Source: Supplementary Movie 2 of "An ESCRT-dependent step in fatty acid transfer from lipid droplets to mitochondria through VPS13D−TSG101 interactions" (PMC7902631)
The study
The authors use cultured mammalian cells to ask what the large protein VPS13D does at places where mitochondria and lipid droplets (fat stores) lie close together.

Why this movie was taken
To follow the two organelles over time in live HEK293 cells given control (scrambled, "scr", top row) or VPS13D siRNA (bottom row), which lowers VPS13D. Small cell regions are shown by confocal microscopy. Blue: mitochondria (mitoBFP). Magenta: lipid droplets; the movie description says BODIPY 558/568 dye, but the matching figure legend implies the droplet membrane protein ACSL3-Halo, so the label is uncertain. Left: blue and magenta. Right: same view with white added where software finds overlapping blue and magenta pixels, taken as possible contacts. There are 20 frames, 13.19 s apart (top, clock to 04:10 min:s) and 19.28 s apart (bottom, clock to 06:06), so the rows are not synchronous. Scale bar: 10 µm in the movie description, 2 µm in the figure legend; 2 µm seems likelier.

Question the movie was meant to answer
How do mitochondria and lipid droplets behave relative to each other over time, and does this differ between the two treatments?

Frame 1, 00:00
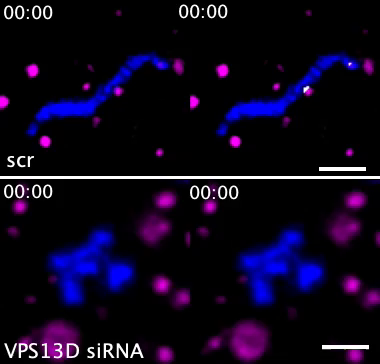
Fat stored as neutral lipid in droplets can be released as fatty acids and burned by mitochondria, and close contacts between the two organelles are thought to ease that transfer. VPS13D belongs to a family of long, rod-like proteins that carry lipids between membranes, so it could serve such contacts as a bridge or a conduit. Lowering it by siRNA tests whether droplets still meet mitochondria and stay beside them.

In the control cell, a single tubular mitochondrion runs among small, scattered droplets. One droplet lies against the middle of the tubule, where overlap is scored. A second, tiny overlap sits inside the tubule's end, perhaps a small droplet above or below it. Most other droplets are free at this moment. In the VPS13D-depleted cell, the mitochondria form a compact group of short, thick lobes, and no overlap is scored even though a faint, small droplet lies beside them. Severely enlarged mitochondria have been reported after VPS13D loss in HeLa cells and patient fibroblasts (PMC8384225). Some droplets here are much larger, and the biggest has a brighter rim, which would suit a droplet-surface label without proving one.

Overlap at this resolution shows proximity, not a tether, and one region per treatment cannot establish a difference. Persistence over time will be more informative.

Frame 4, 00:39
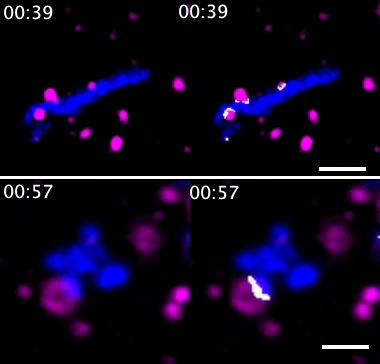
In the control cell, droplets and the mitochondrion keep meeting. Overlap is scored near mid-tubule in each frame to 00:26, and by 00:39 three distinct droplets lie against the tubule, with a tiny fourth overlap at its end. Droplets shift so far between frames that I cannot tell one lasting partner from successive visitors. The tubule itself straightens and its end becomes patchy, perhaps by leaving the focal plane; fission is not shown.

In the VPS13D-depleted cell, the lobes largely hold their arrangement and the central cluster has no scored overlap through 00:38. By 00:57 a large droplet, possibly the one that was nearby before, lies against the lower lobe, with overlap along a broad interface. A small, faint droplet also overlies the upper lobe then but is not scored, so the software misses dim candidates. Depletion therefore does not abolish close approach here, though knockdown may be incomplete. Motor-driven transport or cytoplasmic jostling could bring them together, and the large droplet offers more surface for overlap. Whether this apposition lasts is the useful test.

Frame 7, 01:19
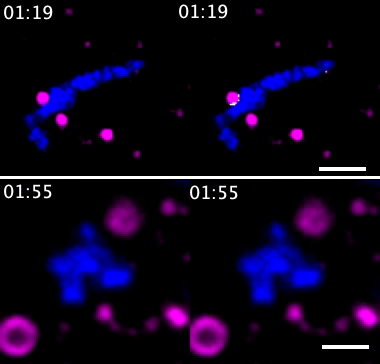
Droplets keep touching and leaving mitochondria in both cells, but the control tubule has a partner in every frame while the depleted cluster loses its own. In the control, a droplet overlaps mid-tubule almost completely at 00:52 and 01:05, possibly the same one. By 01:19 overlap is only a thin edge on a droplet beside the tubule, and another droplet sits close by unscored. Full overlap may mean a droplet lying above or below the tubule. The tubule's end piece is joined to it only by faint mitoBFP signal at 00:52 and 01:05, then looks continuous again by 01:19. A thin neck or a link dipping out of focus fits this better than a completed fission.

In the VPS13D-depleted cell, the large droplet stays on the lower lobe through 01:17, then moves about one scale-bar length away by 01:36. A second large droplet meets the upper lobe at 01:36 and is unscored by 01:55, when it blurs, probably shifting focus. The lobes barely move, so droplet motion mainly ends these encounters. That would fit weaker tethering, but ordinary droplet motility could also explain it. The hollow droplet signal leans toward the surface label ACSL3-Halo but does not settle it, because a BODIPY-C12-labelled droplet in the study's other movie is solid while bright and shows a dark centre when dim.

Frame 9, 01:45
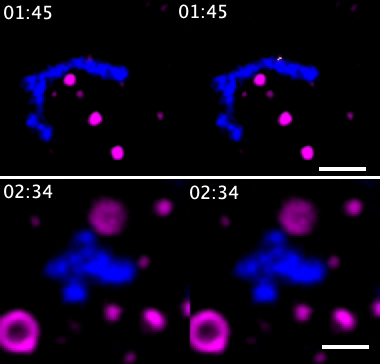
Droplets in both cells now mostly come close to mitochondria without scored overlap, and the control contacts become small. In the control, the droplet at the tubule's thick part is no longer on it by 01:32. A smaller droplet overlaps farther along the tubule instead, and by 01:45 only a faint speck on its outer edge is scored. Brighter droplets sit in its bends at both times, unscored. The tubule meanwhile bends into an arch within 13 s, probably pulled by motors or carried by cytoplasmic movement, so mitochondrial motion also reshuffles partners here.

In the VPS13D-depleted cell, no overlap is scored at 02:14 or 02:34, although a large droplet nears the upper lobe and a small one the side lobe. The large droplet is a dim, mottled disc, possibly the cap of a surface-labelled droplet centred at another depth, so their true separation is unclear. Such near misses could be contacts below the threshold, which makes the difference between treatments less clear-cut than scored overlap suggests.

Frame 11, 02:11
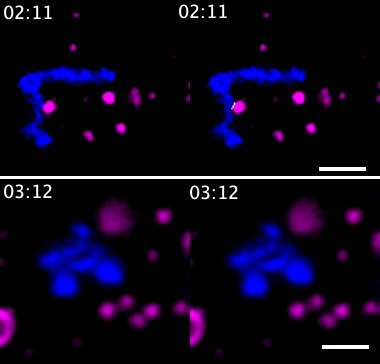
Droplets meet mitochondria in a brief burst in both cells, then most of the contacts end. In the control, the tubule gains partners by 01:58: one droplet straddles the arch, two sit together at the bend, another lies at the tip, and a speck overlaps the corner. By 02:11 one droplet keeps a thin scored edge on the descending arm, perhaps one of the bend pair sliding along, while the upper arm straightens. Most control contacts therefore also turn over within a frame or two.

In the VPS13D-depleted cell, the large droplet shifts onto the upper lobe and a small one appears beside the lower lobe at 02:53; both overlaps are gone by 03:12. The near miss at 02:34 thus becomes a scored contact after a small displacement. Droplet movement again explains most of the separation. The lower and side lobes look rounder, through swelling, reshaping or focus. Contact formation survives depletion, and any retention defect remains unproven.

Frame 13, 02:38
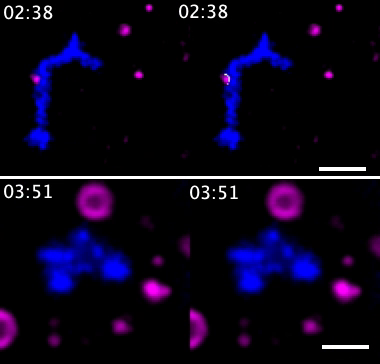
The control mitochondrion keeps a scored droplet contact in each frame, but probably exchanges its partner again, while it also changes from an L to a T. At 02:25 a droplet sits at the tubule's lower end with a broader interface than the thin edge at 02:11, so it may be the same droplet sliding down the arm. The upper arm now extends past its junction with the descending arm as a short stub, giving three arms. By 02:38 the lower end is bare, and a smaller droplet touches the outer side of the arm near the bend. The stub is gone and a sharp point projects instead from partway along the upper arm. Motor pulling, a short branch whose junction shifts, or a tubule crossing in depth could each explain this 13 s change.

In the VPS13D-depleted cell, nothing is scored at 03:32 or 03:51, yet a faint droplet visibly overlies the lower lobe at 03:32. The software therefore misses dim candidates, and scored absence is not proof of separation. The large droplet, a dim disc until 03:32, is a crisp ring just beyond the upper lobe by 03:51. If it is the same droplet, this supports the out-of-focus cap reading.

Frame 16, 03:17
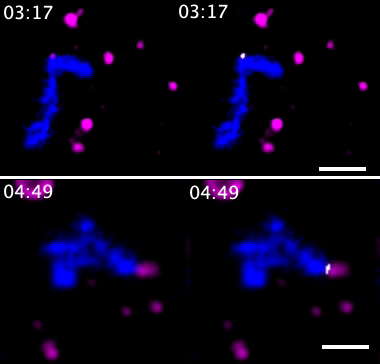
The two cells now swap the pattern suggested earlier: the control mitochondrion briefly loses every scored partner, while the VPS13D-depleted cluster holds one across two frames. In the control, no overlap is scored at 02:51, the first such gap. A droplet then touches the tubule's lower end along a thin edge at 03:04, and by 03:17 only a tiny droplet at the corner is scored, while brighter ones lie free beside the lower arm. The sharp point on the upper arm is gone within 13 s, leaving a plain L. Transient pulling would do this, but so would a branch tilting out of the focal plane.

In the depleted cell, two touching droplets sit at the side lobe's tip at 04:29, one of them scored, and a faint droplet on the lobe's upper edge scores a separate speck. By 04:49 one elongated droplet remains scored at the tip, perhaps the pair superimposed, and the upper-edge droplet is gone. The lobe reaches slightly toward the tip droplet, so its earlier rounding was not fixed swelling. The large ring-shaped droplet drifts away from the upper lobe. Contacts can therefore form, and perhaps last about 20 s, despite depletion, as the large droplet's did earlier, which weakens the case here for a simple retention defect.

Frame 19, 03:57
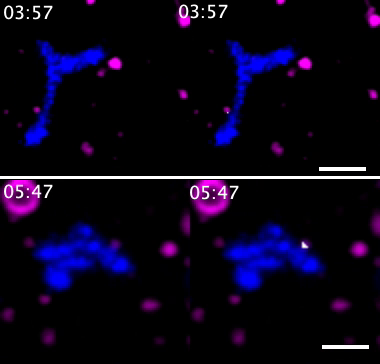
Mitochondria and droplets keep meeting briefly in both cells, but in the control the mitochondrion's own remodelling now does much of the reshuffling. Its bend gathers into a thick knot with a thin arm by 03:31, when a droplet overlaps the arm and two others score specks. By 03:44 the tubule is straighter and nothing is scored, though a bright droplet lies beside its lower end. By 03:57 it has three arms, with only a speck of overlap on the lower one. Motor pulling, folding or branch formation could all produce this. A third arm was also visible at 02:25, when the tubule was T-shaped, so a branch that moves in and out of view is plausible.

In the VPS13D-depleted cell, a droplet on the side lobe is scored at 05:08, while a second, faint one lies unscored at its tip. None is scored at 05:27, then a small one is at the lobe's upper edge at 05:47, close to where a faint droplet was scored at 04:29. That site was empty in the frames between, so this is a return or a new visitor, not one lasting contact. The lobe's occupancy from 04:29 to 05:08 spans about 39 s, probably by successive droplets. Brief contacts therefore occur in both cells, with no clear retention difference here.

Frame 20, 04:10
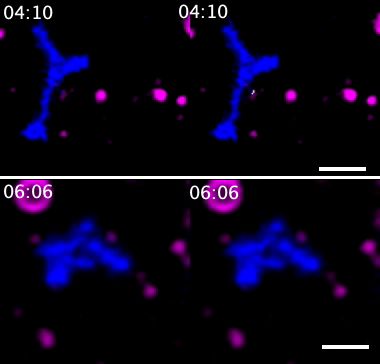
The control mitochondrion keeps its three-armed shape in a second consecutive frame, which favours a real branch over a passing fold, although a crossing tubule is still possible. The upper arm extends while the side arm shortens, so the organelle is still being pulled or reshaped. The droplet scored at 03:57 is no longer beside the lower arm. The only overlap now falls on a faint droplet separated from the tubule by a dark gap, with its own trace of mitoBFP. This could be a mitochondrial fragment, an out-of-focus piece or noise, so the score is not good evidence of contact with this tubule.

In the VPS13D-depleted cell, the small droplet scored at 05:47 is probably still near the side lobe's upper edge, but just beyond overlap. Another stays unscored near the tip of the lobe on the opposite side of the cluster. A gap inside the cluster shows again, as it did at 03:32 and from 04:29 to 05:08, so these are linked tubules that shift slightly rather than a fixed swollen mass.

By the end, both cells show brief, shifting encounters. Scored contacts seem more frequent in the control, but these two regions cannot establish a VPS13D effect on tethering or lipid transfer.

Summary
Lipid droplets store neutral fat, and mitochondria can burn the fatty acids it yields. Close apposition may ease that transfer, and VPS13D is a candidate lipid-transfer bridge. In the control cell, small droplets repeatedly met one tubular mitochondrion, usually for a frame or two before partners apparently changed. Overlap was scored in most frames, with gaps at 02:51 and 03:44. The tubule also reshuffled its partners by moving: it arched by 01:45, was L-shaped at 02:11, T-shaped at 02:25, L-shaped again by 02:51 and three-armed from 03:57 to 04:10.

In the VPS13D-depleted cell, a compact mitochondrial cluster largely held its position while droplets came and went. A large droplet lay on the lower lobe from 00:57 to 01:17, another met the upper lobe at 01:36, and brief overlaps appeared at 02:53. The side lobe had a scored partner from 04:29 to 05:08, probably successive droplets, and again at 05:47. By 06:06, nearby droplets were unscored.

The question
Partly. The movie shows that encounters are dynamic under both treatments and that depletion does not abolish them. The control has scored overlap in 18 of 20 frames (01:19, 02:11 and 03:17 are examples), though the 04:10 score lies off the tubule. The depleted cell has it in eight (04:49, but not 00:00, 01:55, 03:12 or 06:06). That direction fits fewer contacts after VPS13D loss, but contact duration does not clearly differ. Much of the gap may come from how crowded and how placed the organelles are: pairing each mitochondrial outline with droplets from frames at least three apart still gives overlap in roughly three quarters of control pairings and one quarter of depleted ones, a rough comparison. When the depleted cell's large droplets do touch, their overlap is broader than most in the control. One region per treatment, unequal frame intervals, different droplet and mitochondrial shapes, missed faint droplets and knockdown of unknown efficiency prevent a firm conclusion. Overlap cannot reveal tethering or lipid transfer.

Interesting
First, the depleted region contains much larger droplets, including rings seen at 01:55 and 06:06, about 1.8 µm across against roughly 0.4 to 0.7 µm for most control droplets if the bar is 2 µm. Fat may be released poorly, or droplets may fuse or grow more. I am confident of the size difference here, but not of its cause. Droplet volumes in many cells, rescue with wild-type or transfer-dead VPS13D, and labelled fatty-acid chase would test it.

Second, the control mitochondrion reshapes extensively and shows a third arm at 02:25 and again at 03:57, whereas the depleted cluster shifts little, although gaps between its tubules open and close. VPS13D loss might impair motility or remodelling, although mitochondria vary within cells. My confidence in a VPS13D effect is low. Matched-interval tracking in three dimensions, with microtubule disruption and rescue, would help.

Third, droplets sometimes look linked: a faint curved strand joins several at 01:55, and a group gathers at 03:12 in the depleted cell; a control droplet has a small tail at 03:17. They might share ER or a microtubule track, but motion during scanning could smear the signal. My confidence is low; faster imaging with ER and microtubule markers would distinguish these.

